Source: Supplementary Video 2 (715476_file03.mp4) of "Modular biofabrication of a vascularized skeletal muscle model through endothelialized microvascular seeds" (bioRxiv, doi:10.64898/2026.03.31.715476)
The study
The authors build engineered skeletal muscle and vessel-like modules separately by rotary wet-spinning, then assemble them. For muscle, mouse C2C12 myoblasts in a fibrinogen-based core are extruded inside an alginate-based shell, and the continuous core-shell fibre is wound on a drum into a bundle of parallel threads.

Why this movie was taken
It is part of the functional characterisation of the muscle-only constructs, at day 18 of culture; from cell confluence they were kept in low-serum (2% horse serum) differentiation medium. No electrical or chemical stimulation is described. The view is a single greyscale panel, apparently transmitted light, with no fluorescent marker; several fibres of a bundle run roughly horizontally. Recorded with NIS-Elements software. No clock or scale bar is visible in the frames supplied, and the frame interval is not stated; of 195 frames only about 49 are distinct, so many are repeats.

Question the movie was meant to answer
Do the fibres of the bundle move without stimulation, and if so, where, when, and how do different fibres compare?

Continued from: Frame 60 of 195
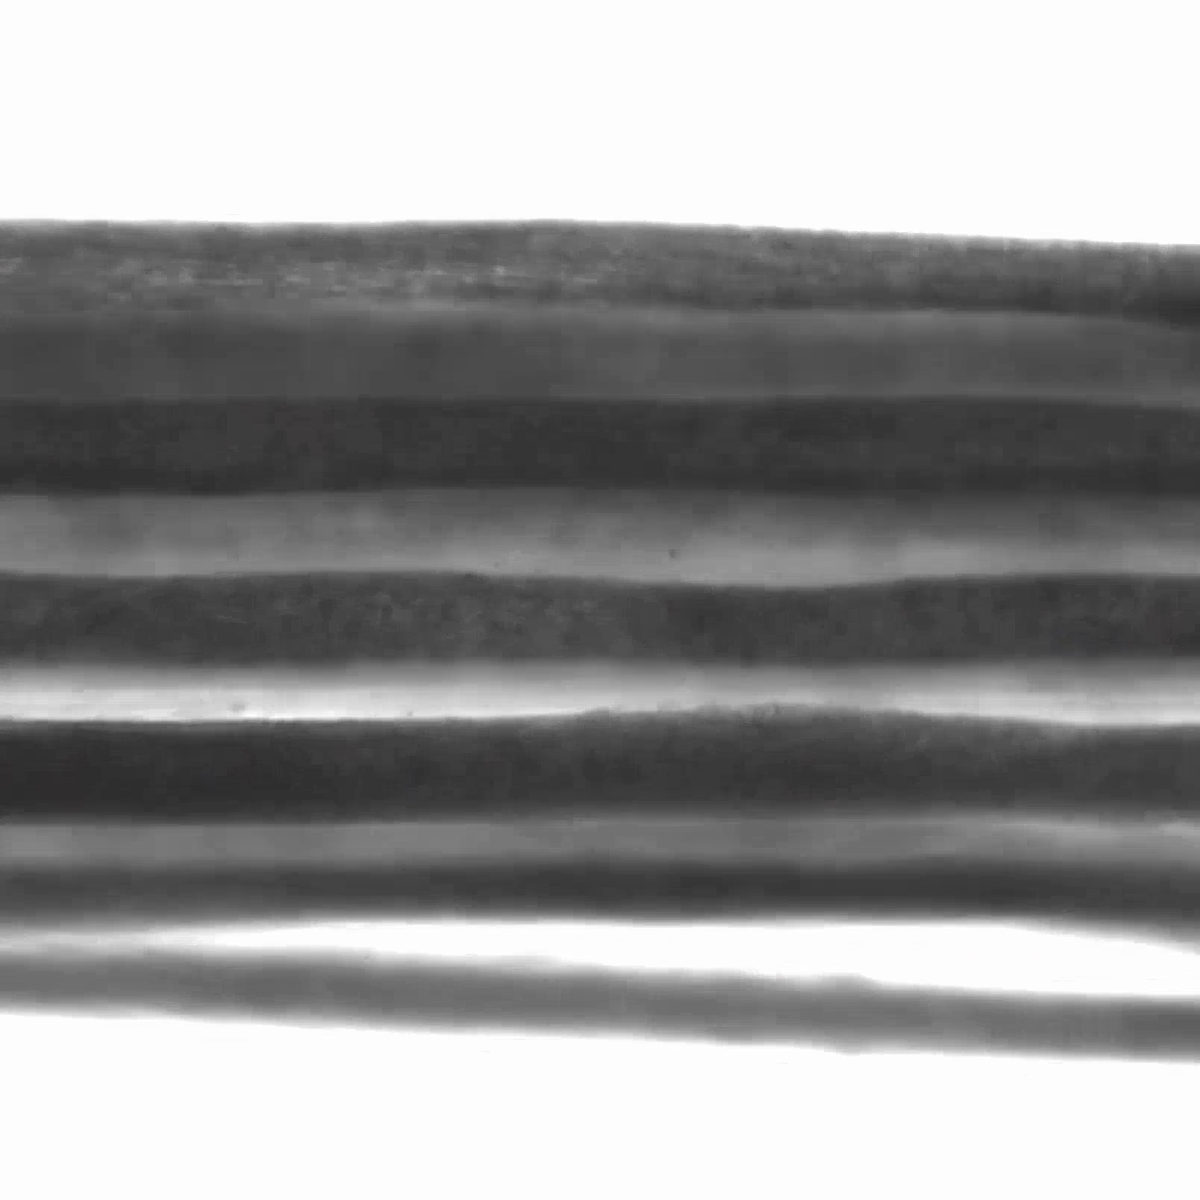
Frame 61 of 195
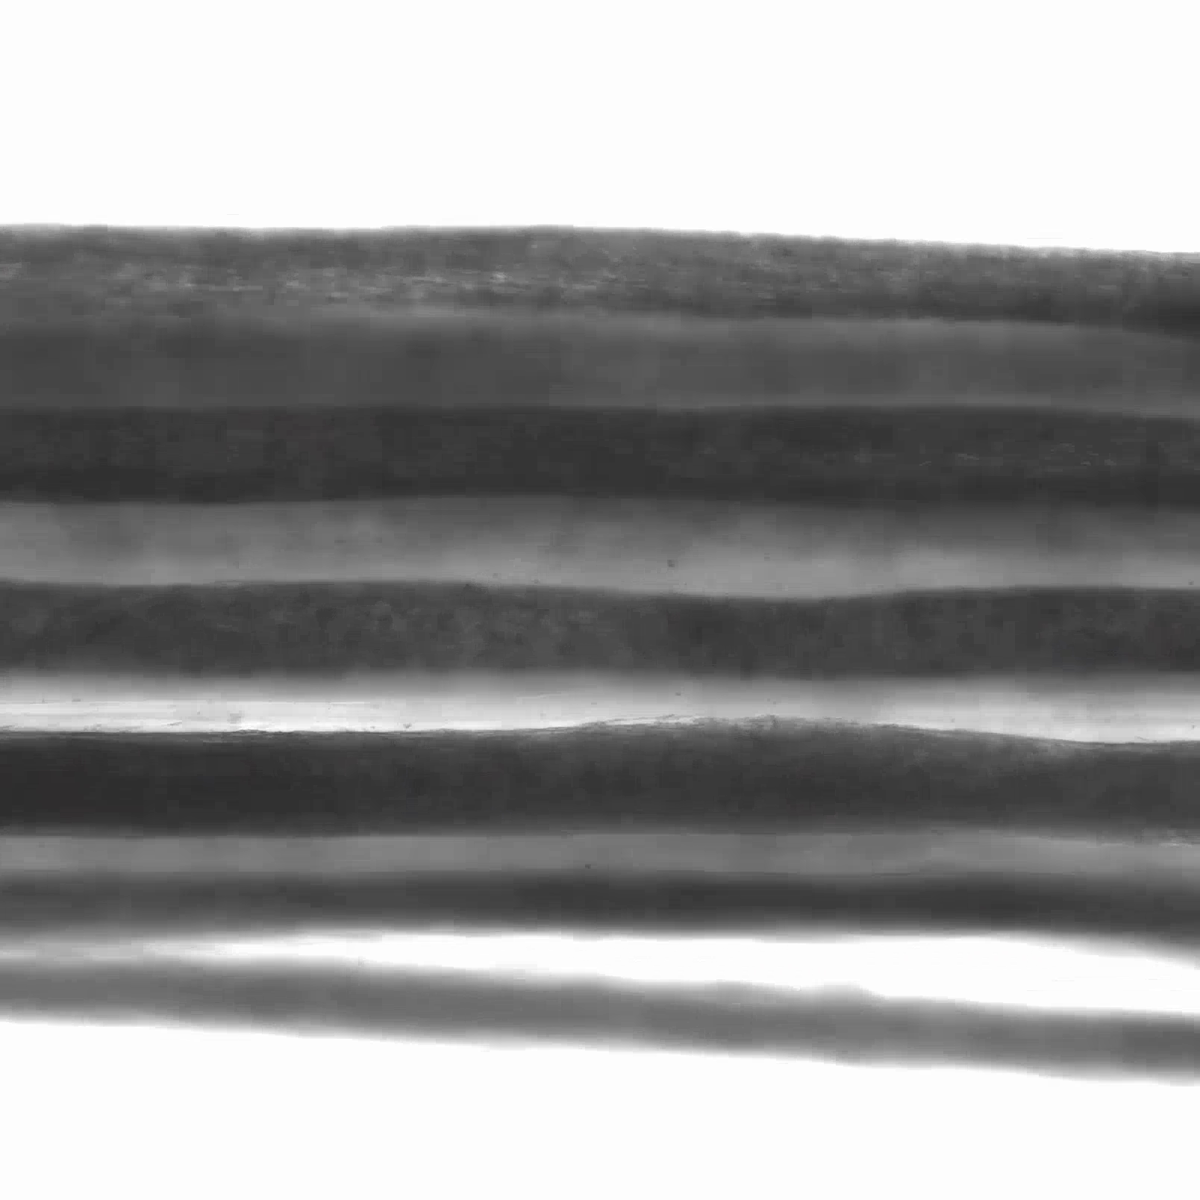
The bundle completes its relaxation from this twitch in one step, as expected if myosin lets go of actin when calcium is recaptured and the stretched matrix and anchorage recoil. The return grows down the bundle: the topmost thread, which had already lost more than half its rise, moves least, the fourth and fifth move further and nearly together, and the sixth swings more than twice as far at its right end as at its left.

In two successive twitches the lower pair has risen after the upper threads and begun to fall after the topmost. A delay on both limbs is what soft, viscous links would impose on threads pulled from above, since they resist both fast lifting and fast recoil; later firing of the lower threads' own myotubes would also fit.

The fourth thread's streaks sharpen again, fitting reversible tilt or settling in depth, and no local lengthening is resolved.

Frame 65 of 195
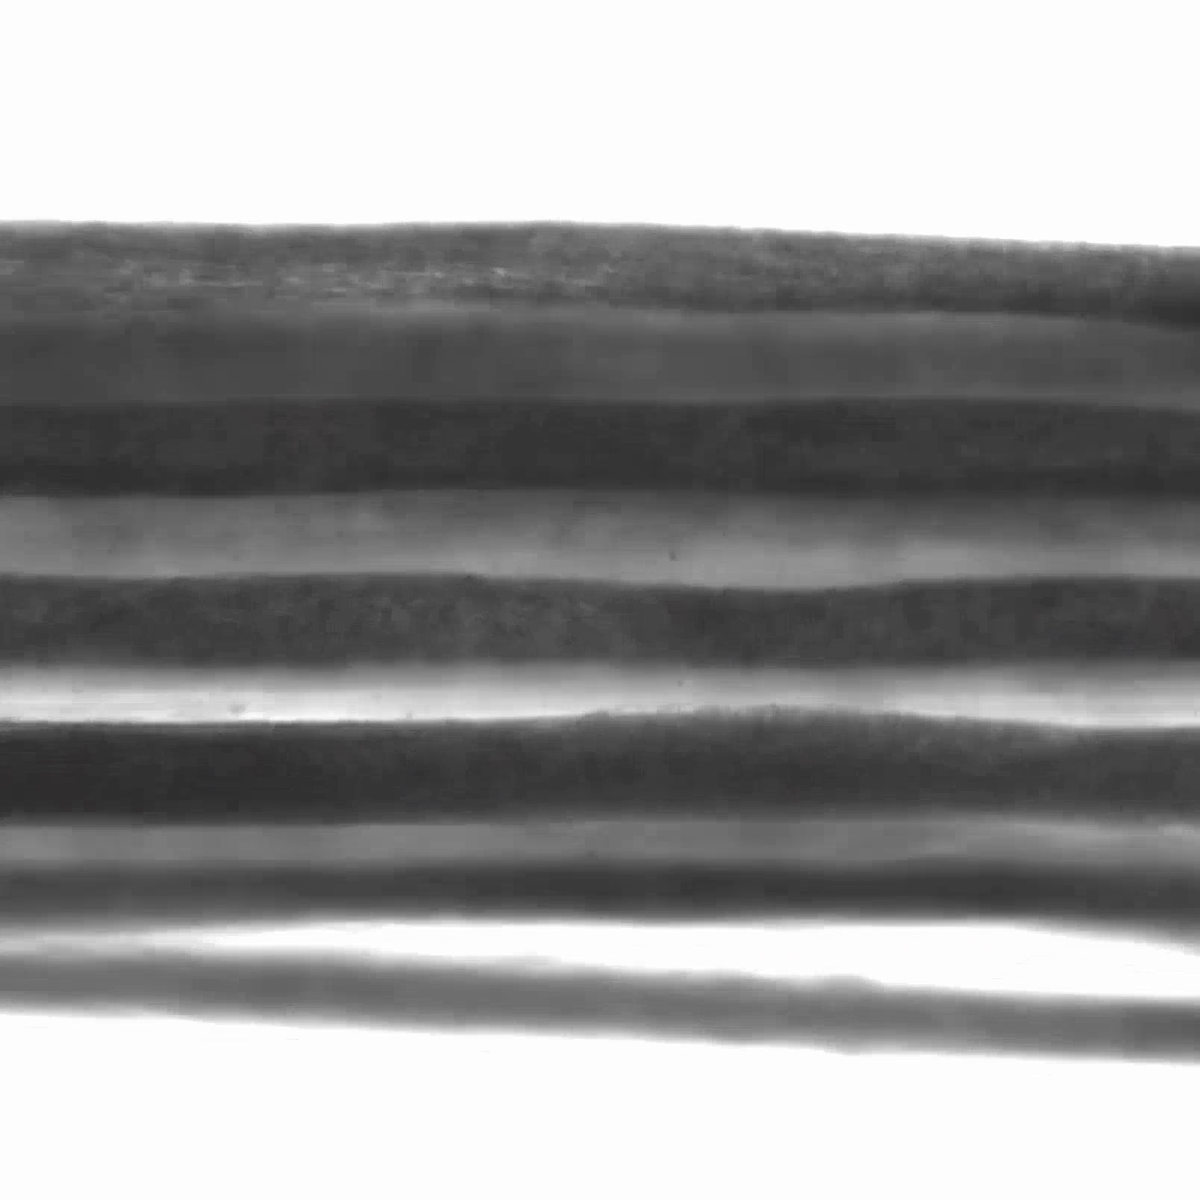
The bundle twitches once more, and the pull again passes across the threads from top to bottom. After two frames of slight settling, the upper four threads jerk up, farther toward the right end and the topmost most, while the lower pair shifts less. One step later the topmost has lost about two thirds of its rise there, the second and third are sinking too, the fourth has barely begun to fall, and the fifth and sixth make most of their climb.

This gradation fits force fading first in or near the upper threads while slack, viscous links, or later-firing myotubes, keep the lower ones moving. Opposite motions make a plain stage shift unlikely, though a shared displacement added to relaxation is not excluded.

The jerk again comes five frames after the last, following the same pause, so the rhythm looks steady. The bundle is caught slightly further through its twitch than in the last two, which accounts for the lower pair already being partly raised at the first step. A regularly recovering group of myotubes would explain this.

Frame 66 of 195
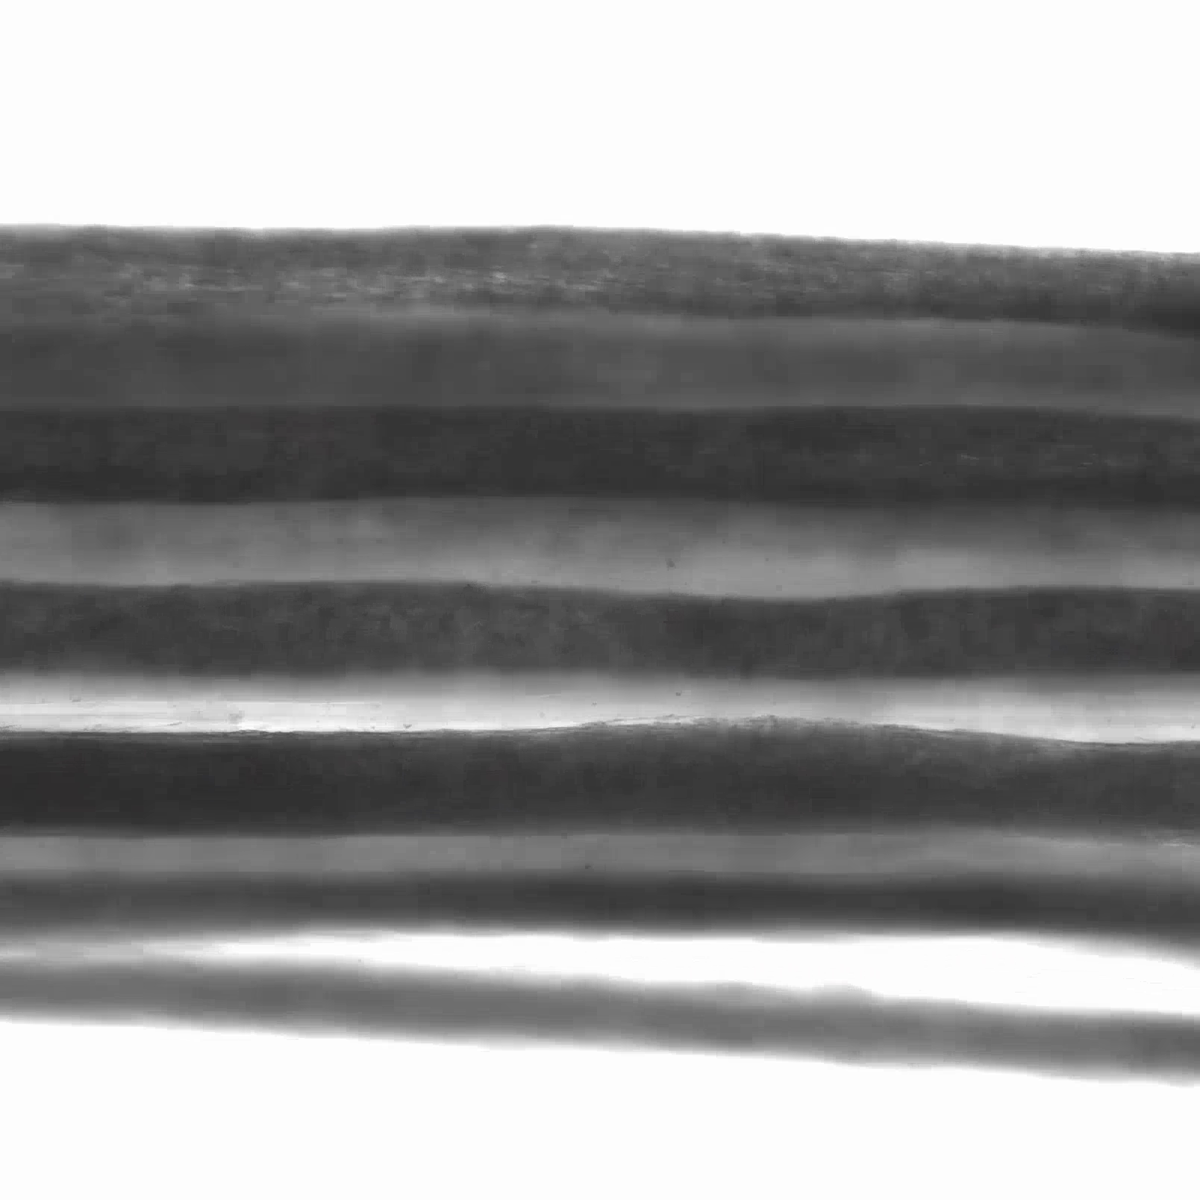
The bundle completes its relaxation in one step, as expected if myosin releases actin after calcium recapture and the stretched matrix and anchorage recoil. The topmost thread returns least because it had already lost much of its rise. The second and third go somewhat farther, and the fourth and fifth farther still, so the space between those two hardly changes.

The fall has thus passed down the bundle: the topmost started first, the fourth had only begun, and the lower pair, last to rise, drops only now. This fits the top threads releasing first and the fifth and sixth being carried mainly through the fourth, but force in the lower threads' own myotubes ending later would look alike. The sixth swings about twice as far at its right end as at its left, outrunning the fifth there, so its anchorage probably differs.

The fourth thread's edge streaks sharpen, as after earlier twitches. This is the third such staggered cycle in a row, and no local lengthening is resolved.

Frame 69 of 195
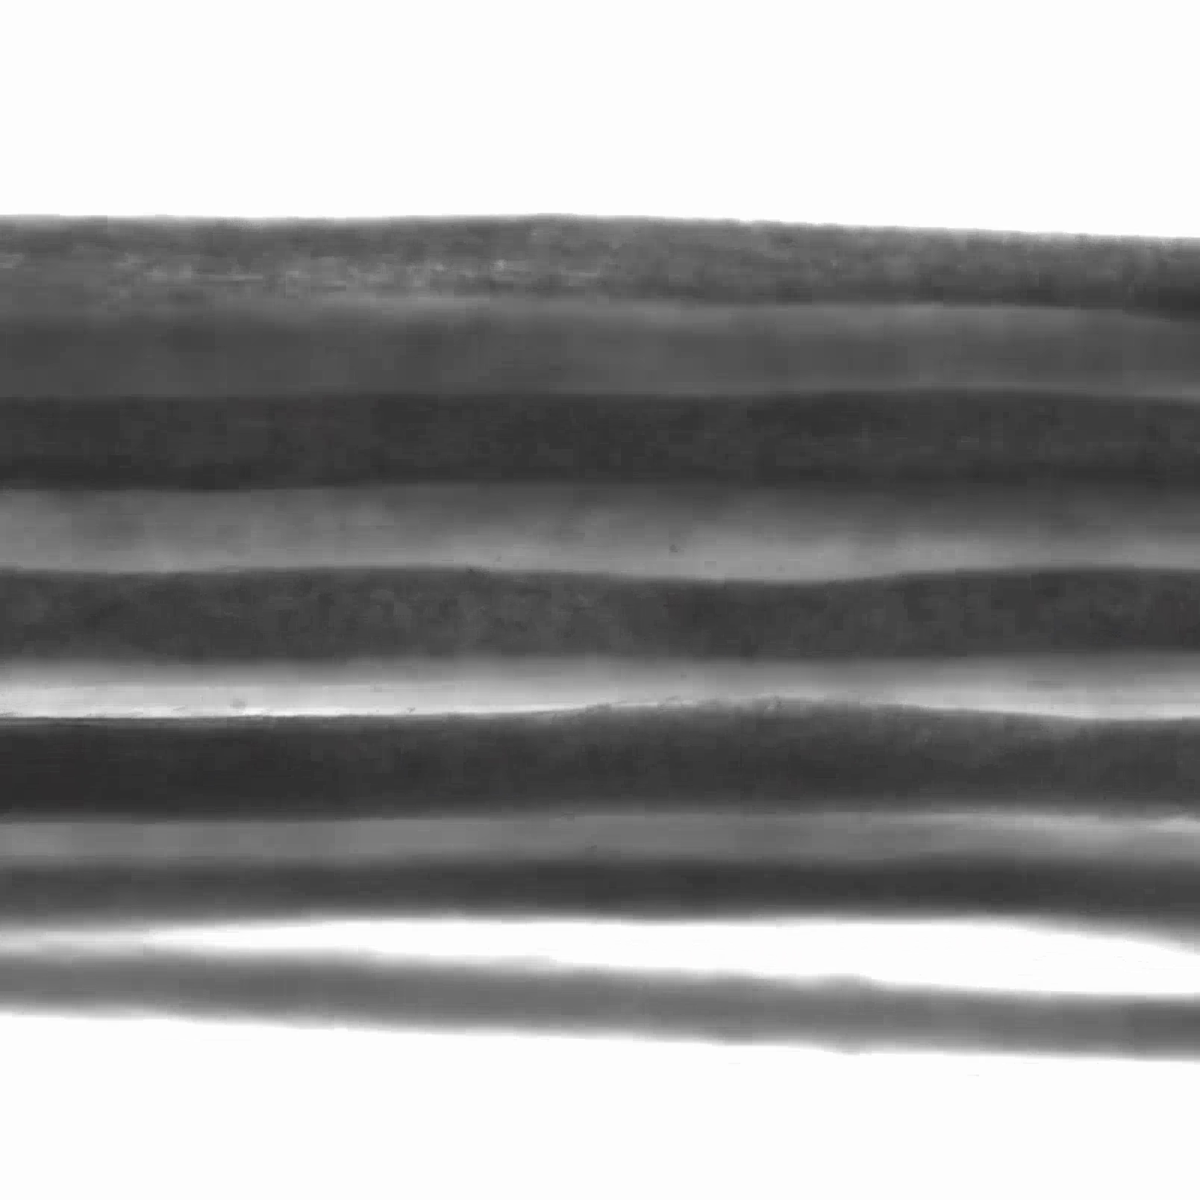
The bundle twitches again, and this time it is caught earlier in the rise, so the spread down the threads is clearest. The upper threads jerk up first, the topmost at the right end twice as far as the fourth, while the fifth and sixth have not risen at all and the sixth's left end dips, reopening the gap below the fourth. In the next step the lower pair makes its climb and the second, third and fourth keep rising, while the topmost stands at almost the same height.

That height is only about two thirds of its usual peak. In the earlier rises the topmost stood higher than this by the time the fourth was so far up, so it has probably crested between the two samples and is already sinking, as in the last three twitches. Slack or viscous coupling, or later-firing myotubes, remain the likely causes of the delay.

The sixth's left end also dipped at the start of recent twitches, so this is probably a see-saw about an attachment rather than leftover settling. The jerk comes four frames after the last, again within the range one steady rhythm sampled at different points would give. The sixth again swings more at its right end than at its left.

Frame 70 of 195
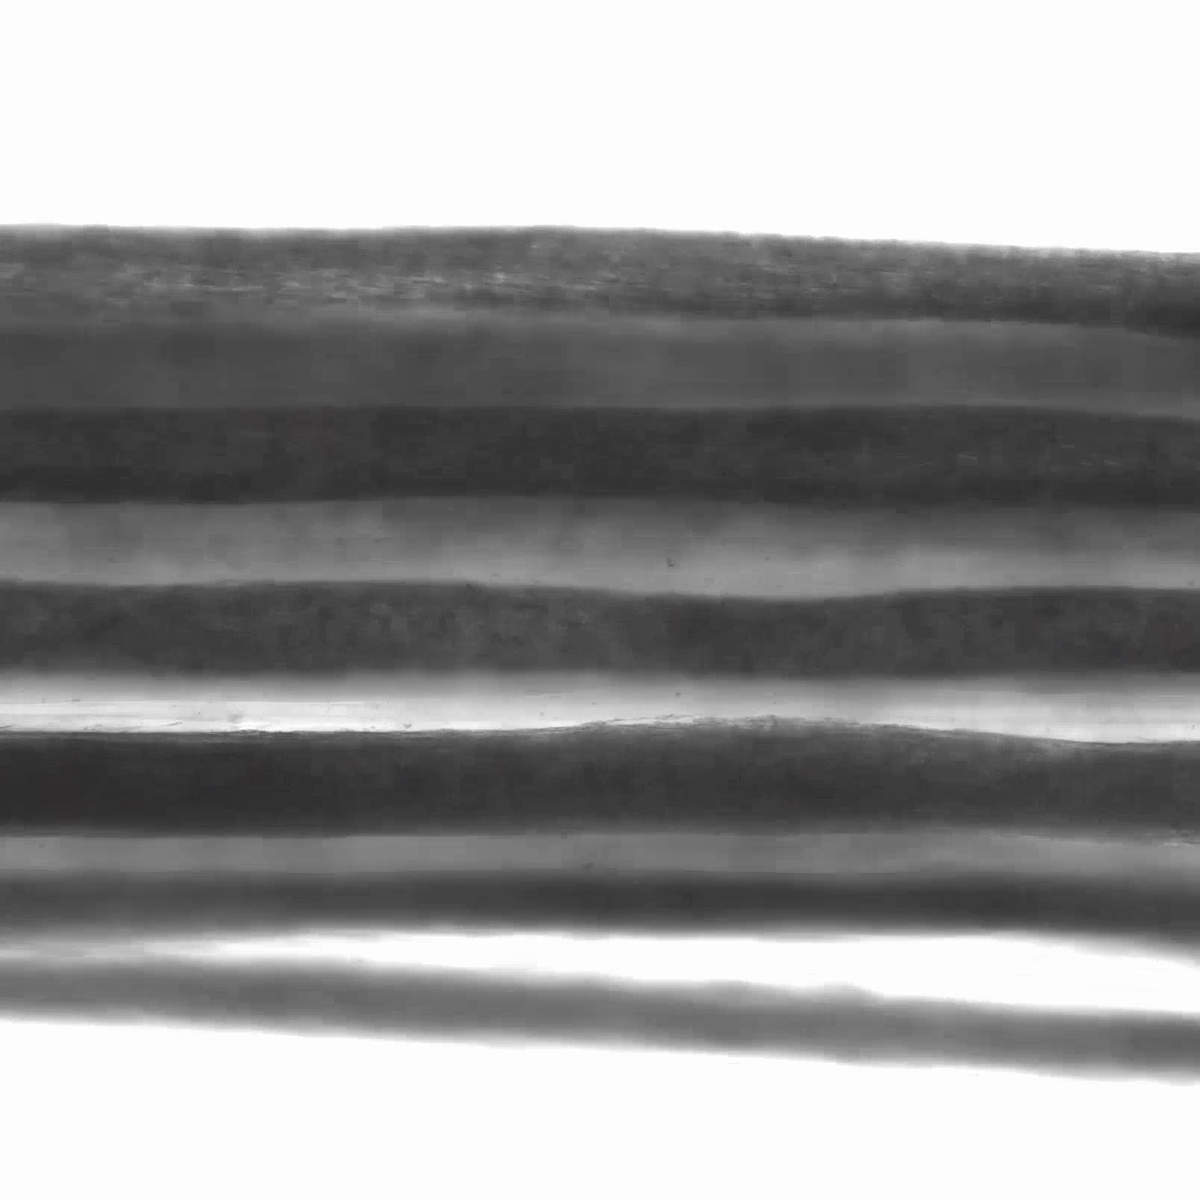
The bundle completes its relaxation in one step, with all threads back close to rest, as expected if myosin lets go of actin once calcium is recaptured and the stretched matrix and anchorage recoil.

The return grows from the topmost thread to the fourth and is larger toward the right end in each. The topmost again returns least, most simply because it had probably already passed its crest by the previous frame, as in the last three relaxations.

The fifth falls about two thirds as far as the fourth at the right, closing and dimming their gap, more as in the second and third relaxations than in the last three. The previous frame caught the fourth still near its peak, so how closely the two fall together seems to depend on when within the twitch they are seen, not on a change in how they are tied. The fourth's surface streaks sharpen, probably through tilt or settling in depth. The active myotubes remain unidentified.

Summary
The bundle is engineered muscle whose aligned myotubes probably depolarise spontaneously, release stored calcium and pull through actin and myosin; none of these steps is directly imaged. Extended C2C12 cultures elsewhere contract spontaneously (PMC7411013, PMC6555731). About six threads lie almost still until frame 19, then jerk sideways at frame 20, swing back by frame 22, and twitch again at frames 26 and 30, relaxing in one step each time. The jerk at frame 34 instead grows into a contraction held until frame 46, with upper threads about 40 to 60 per cent beyond the displacements at the earlier twitches and only a partial dip at frame 39; it releases at frame 47. Brief twitches then resume at frames 50, 54, 59, 64 and 68. The topmost thread tends to lead both rise and fall, and the fifth and sixth trail. The matrix and anchorage probably supply the recoil. My notes stop at frame 70, but brief twitches continue to the end, with no second held contraction. Each frame from 20 onward differs from the one before, so this is continuing movement and not replayed footage.

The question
Largely answered. The bundle moves repeatedly with no stimulation described: ten contractions start by frame 68 and about 35 in the whole clip. Apart from the held one, they come about four to five frames apart, settling to almost exactly five in the last third; the unknown frame interval prevents a rate. So steady a rhythm suits a pacing group of myotubes, but unreported external pacing would look alike. All six threads move, farther toward the right end. At a typical peak the upper four swing nearly a third of a thread's width there, about twice their left-end travel; the fifth moves about 60 per cent as far as the fourth, and the sixth turns, moving less at its left. Opposite motions of the topmost and lower threads (frames 21, 55, 60, 65) exclude plain stage drift. The movie does not show which threads contract and which are dragged, and no local shortening is resolved.

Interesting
1. The brief twitches seem to share one sequence. The topmost thread's right end lifts first (frames 25, 29, 49) and sinks first (frames 21, 46, 55), while the lower two trail on both limbs. Whether a twitch looks synchronous or staggered depends on when the sparse frames catch it. The order is fairly certain; its cause is not. Viscous links dragging passive threads, or later-firing myotubes, would both fit. Calcium imaging with faster recording, then cutting links between threads, would separate them.

2. The threads turn as they swing: specks slip lengthwise more in the lower bundle than near the top, and travel grows toward one end. This stretch may be carried by contraction elsewhere, about a restraint beyond the left edge. Confidence is moderate. Whole-bundle imaging, strain tracking and moving the anchors would test it.

3. One contraction (frames 34–46) is larger and held, with a ripple, as in partly fused twitches; the next brief twitch follows its release by three frames, the same delay as after ordinary twitches. A burst of firing, with recovery then resetting the rhythm, would explain this. Confidence is moderate for fusion and low for resetting. Timestamped voltage or calcium recording would help, and blocking sodium channels or myosin would check that the movement is muscular.

